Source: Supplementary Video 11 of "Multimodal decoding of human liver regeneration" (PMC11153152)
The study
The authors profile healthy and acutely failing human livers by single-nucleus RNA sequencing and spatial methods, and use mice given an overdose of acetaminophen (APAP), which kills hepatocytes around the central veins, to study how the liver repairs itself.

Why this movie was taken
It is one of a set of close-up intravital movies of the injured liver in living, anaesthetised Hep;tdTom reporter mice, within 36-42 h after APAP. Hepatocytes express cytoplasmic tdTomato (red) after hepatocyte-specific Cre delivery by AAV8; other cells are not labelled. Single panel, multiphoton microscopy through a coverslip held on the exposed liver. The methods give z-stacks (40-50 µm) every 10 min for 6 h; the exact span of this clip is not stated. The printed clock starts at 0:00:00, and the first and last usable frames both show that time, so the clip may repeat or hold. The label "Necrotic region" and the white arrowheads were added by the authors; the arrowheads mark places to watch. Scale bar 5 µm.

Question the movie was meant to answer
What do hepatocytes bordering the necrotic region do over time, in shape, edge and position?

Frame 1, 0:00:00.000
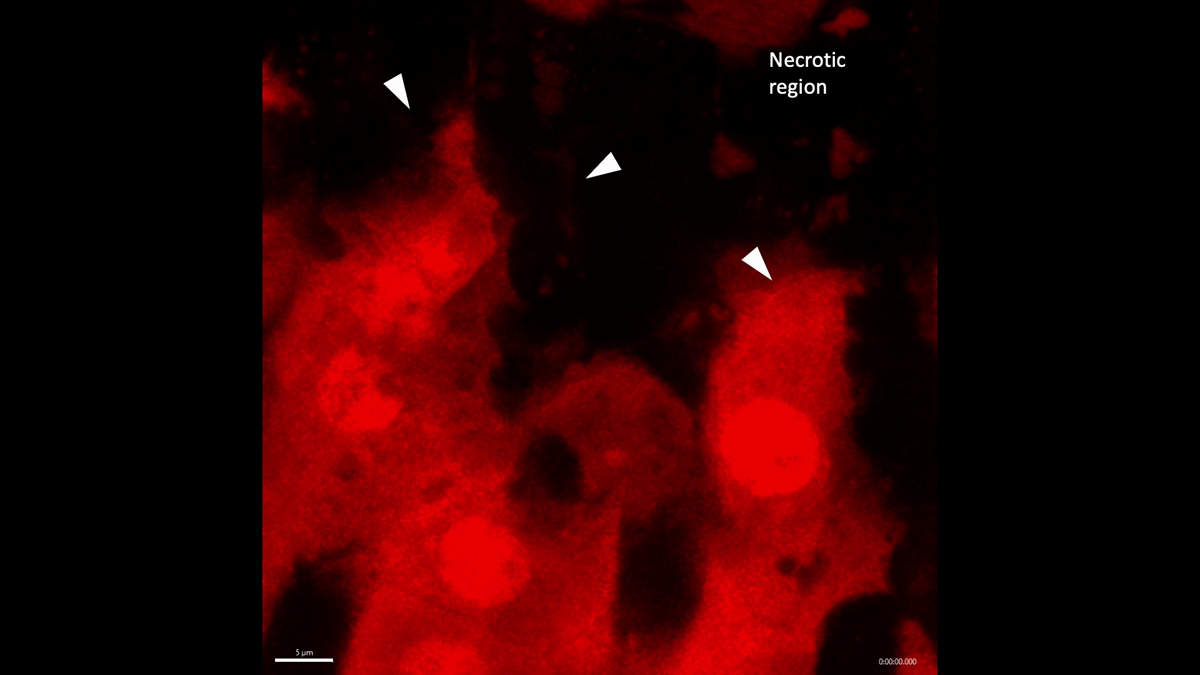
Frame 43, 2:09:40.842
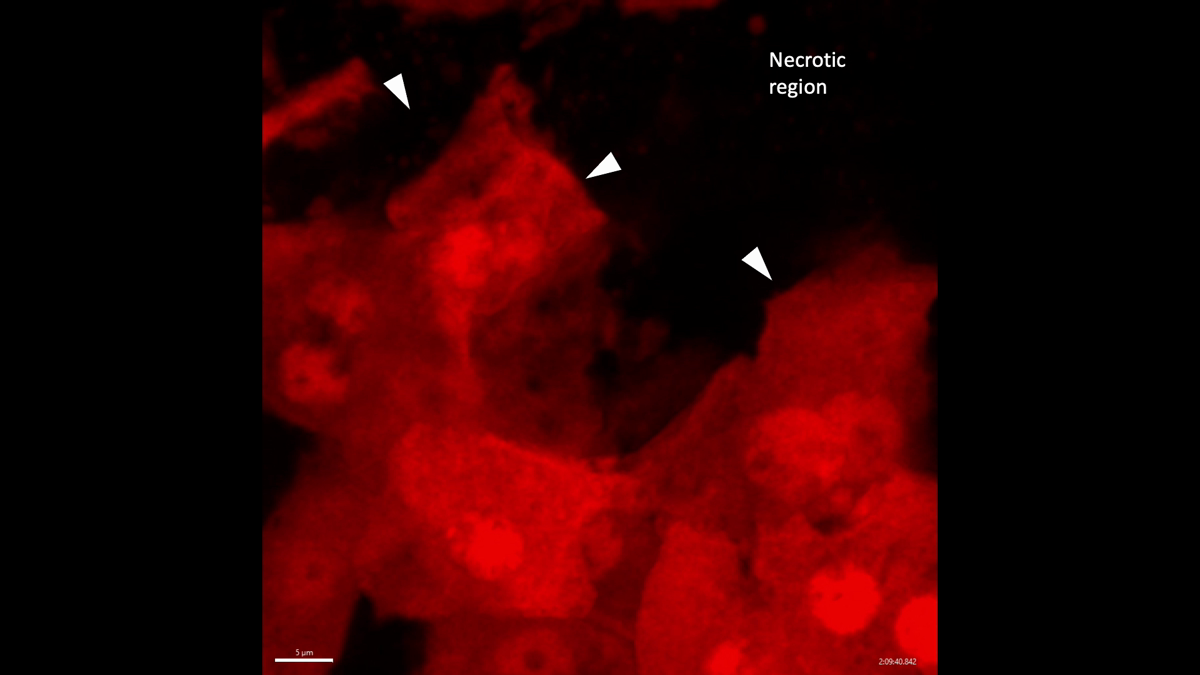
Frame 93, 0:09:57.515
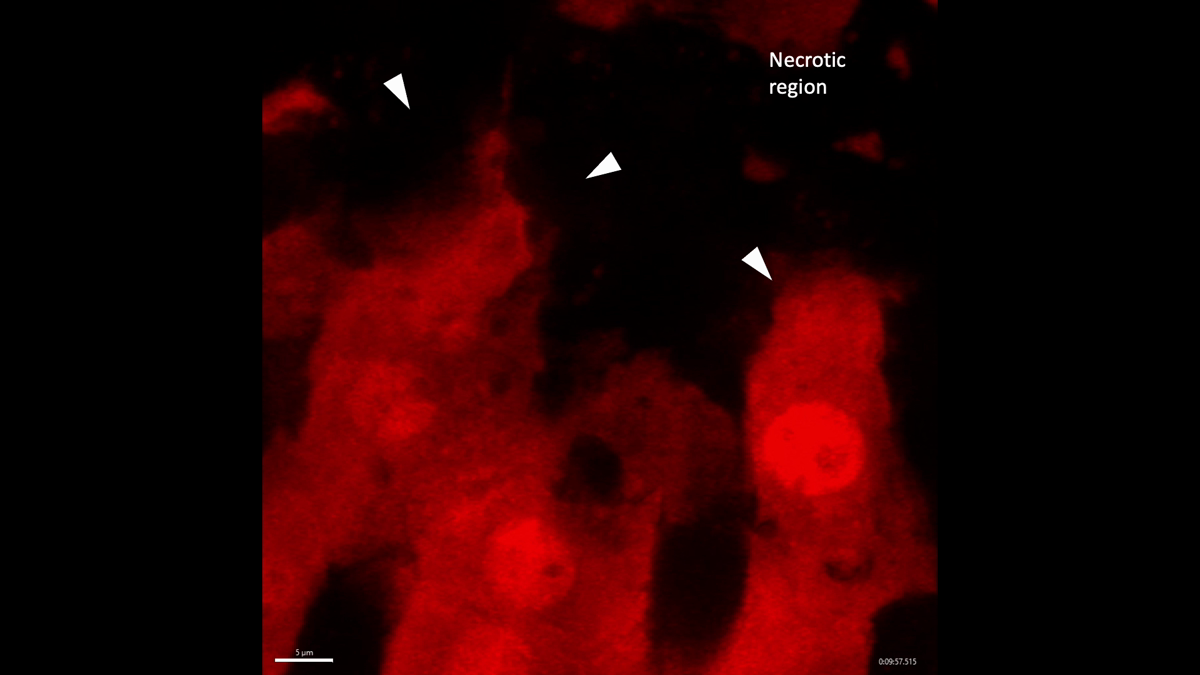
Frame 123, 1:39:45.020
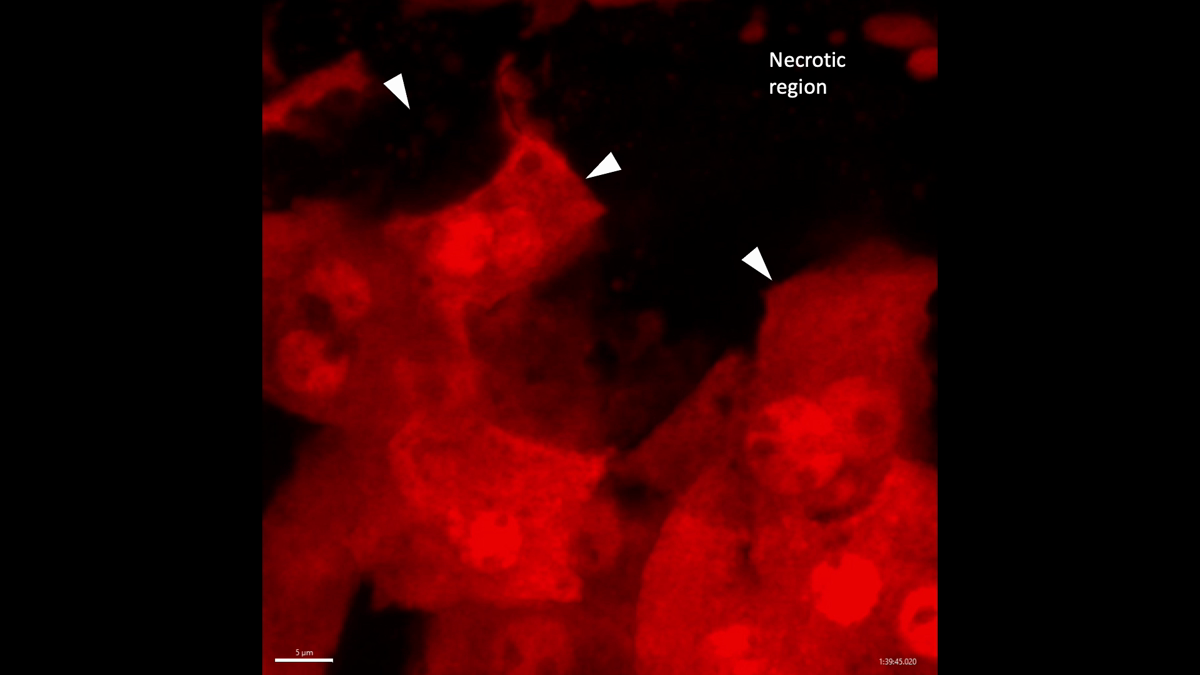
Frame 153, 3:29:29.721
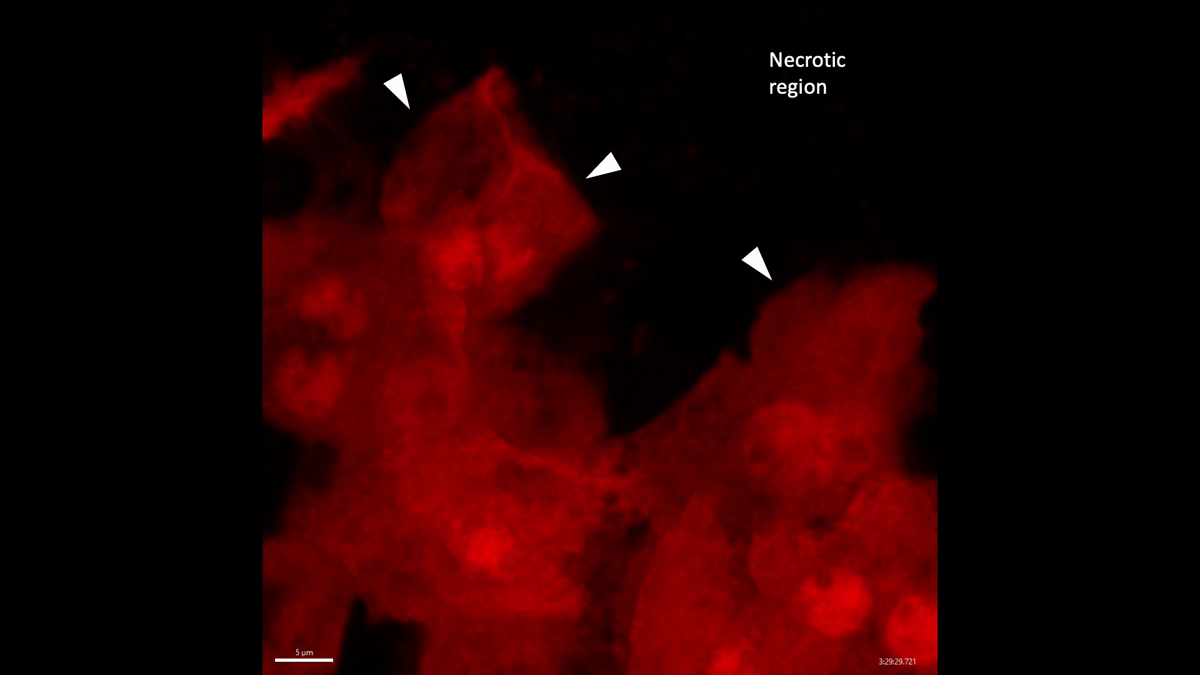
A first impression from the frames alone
Flank fills in one fast step, then creeps outward between two fixed points and stops. Seen: the hollow flank is unchanged to about 1:50. By 2:00 a dimmer sheet about 4 µm deep fills it. The edge then bows out at roughly 2 µm per hour between a corner beside the body and the spike's tip, and stops by about 4:00. The paired nuclei stay nearly fixed and local drift runs the other way. Known: migrating cells can extend lamellae within minutes. Inference: the spike is a pre-placed anchor and a sheet fills the bay, so a hepatocyte spreads without moving its body. A depth shift may inflate the first step, and a stabilised bleb is not excluded.

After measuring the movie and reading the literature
Liver cell's flank fills with a sheet
Beside a dead patch of mouse liver, the hollow side of one surviving cell fills with a dim sheet that then creeps outward about 2 µm per hour, but a faint layer was already there before the sudden "fill", which may be partly movement in depth.

What cannot be tested comes first: there is no z-stack, membrane or adhesion marker, and this is one event in one cell. Depth movement, ownership of the sheet and anchoring by the spike all stay unproven.

A tapered hepatocyte at the edge of a necrotic area carries a spike, and the bay between spike and body looks empty for more than an hour and a half. By 2:00 a dimmer sheet fills it and its edge bows outward. The later part holds up on the one profile measured: from 2:00 to 3:20 the edge moves about 2.5 µm, or 1.9 µm per hour, and stops near 3:30, while the surroundings drift about 1 µm the other way.

The first part needs correcting. The stills lacked the time point 1:49:43, which survives in later loops. At high gain it already shows a faint wedge with its own edge in much of the later footprint. Brightness rises from about 0.15 of the body to 0.24 at 1:50 and 0.64 at 2:00, while the low-threshold edge advances 1.3, 1.4, 0.5, 0.4 and 0.3 µm in successive intervals. The 'one fast step' is a slowing spread plus a sudden brightening.

A whole-field focus jump is disfavoured: the flank brightens 2.8-fold and 11 of 11 other patches stay within 0.86-1.07. Yet two neighbouring nuclei on the left change appearance most at this very step, so a small local depth shift remains possible. Supplementary Video 10, with the same clock and overlapping cells, shows labelled material beside this cell's right corner where Video 11 is almost black, so single views here miss real structures. Its sliver of this flank looks fuller before 2:00, but mixed values and position at the body's edge make that only suggestive.

My preferred reading is a layer partly outside the section that came into it and then spread. Against steady thickening, sheet brightness dips between 2:30 and 3:30. The sheet is rounded and bounded by a bright seam, so a second hepatocyte is possible; a bleb fits poorly.

The authors mark this spot and describe such cells as forming lamellipodia and ruffles; I found no edge kinetics in the text and figures opened. In fibroblasts, sheets advance along earlier projections and pause. None of five other clips shows a clear second case by eye, and four carry the same clock. What is new is the time course of one marked edge.

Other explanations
1) In-plane lamella extending within 10 min from the tapered cell. For: local step, ends at spike and corner, lasts hours. Against: the wedge is there before, and the low-threshold edge moves gradually. About 0.15 as main cause of the step.

2) A second, dimmer hepatocyte or its lobe entering from another depth. For: rounded outline, bright seam along the old flank, dimmer than the body for hours; overlapping material in SV10. Against: appears continuous with the spike tip, no separate nucleus seen, brightness nears the body's late (0.79). About 0.2; not excluded.

3) Stabilised bleb. For: late rounded outline. Against: hours of slow growth, first concave then straight edge, no retraction. About 0.05.

4) Focus shift. As a whole-field shift it is disfavoured (11 of 11 patches keep brightness); a small local tilt is possible because the left neighbours change at that step. About 0.05 as sole cause. The large changes before about 1:20 look like depth drift.

5) Bleaching or display scaling: the field dims while the flank brightens. Negligible.

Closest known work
Nearest: PMC11153152 (opened), the source paper. It reports lamellipodia and ruffling at wound-edge hepatocytes as a class and marks this site. Left as new: only the time course of one edge (faint wedge, brightening, about 2 µm/h creep, stop).

PMC4167701 (opened): in spreading fibroblasts, lamellipodia advance along filopodia adhesions formed earlier, reach their far end and typically pause. Same: a sheet advancing beside an existing thin projection, then stopping. Differs: seconds to minutes, labelled integrins, 2D culture.

PMC3989058 (abstract only): pressure-driven blebs versus actin-driven lamellipodia; basis of the bleb rival.

PMC5735930 (abstract only): epithelial wounds close by crawling and/or purse string.

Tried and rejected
- Whole-field focus jump at 1:59: 11 of 11 patches keep their brightness, though the two left-neighbour nuclei change appearance.
- Loop or splice artefact: the 88-frame loop is regular; missing time points recovered.
- Rim along the flank before 1:40: about 0.09-0.11 of body level 2 µm outside the edge, against 0.04-0.05 on the opposite flank at 60-90 min. Brighter than that control, but the opposite flank is spoiled by the arrowhead from 100 min and the body could shade it differently, so it is only a hint of an earlier layer.
- SV10 as a second section of the flank: only a sliver in view, poor alignment at 80-90 min (0.64-0.74), better at 100-140 min. One automatic alignment failed at 80-120 min and was redone.
- Locating the cell in SV7: no convincing match.
- Debris displacement by the edge: tracks locked onto the drawn arrowhead or sheet and were not used.

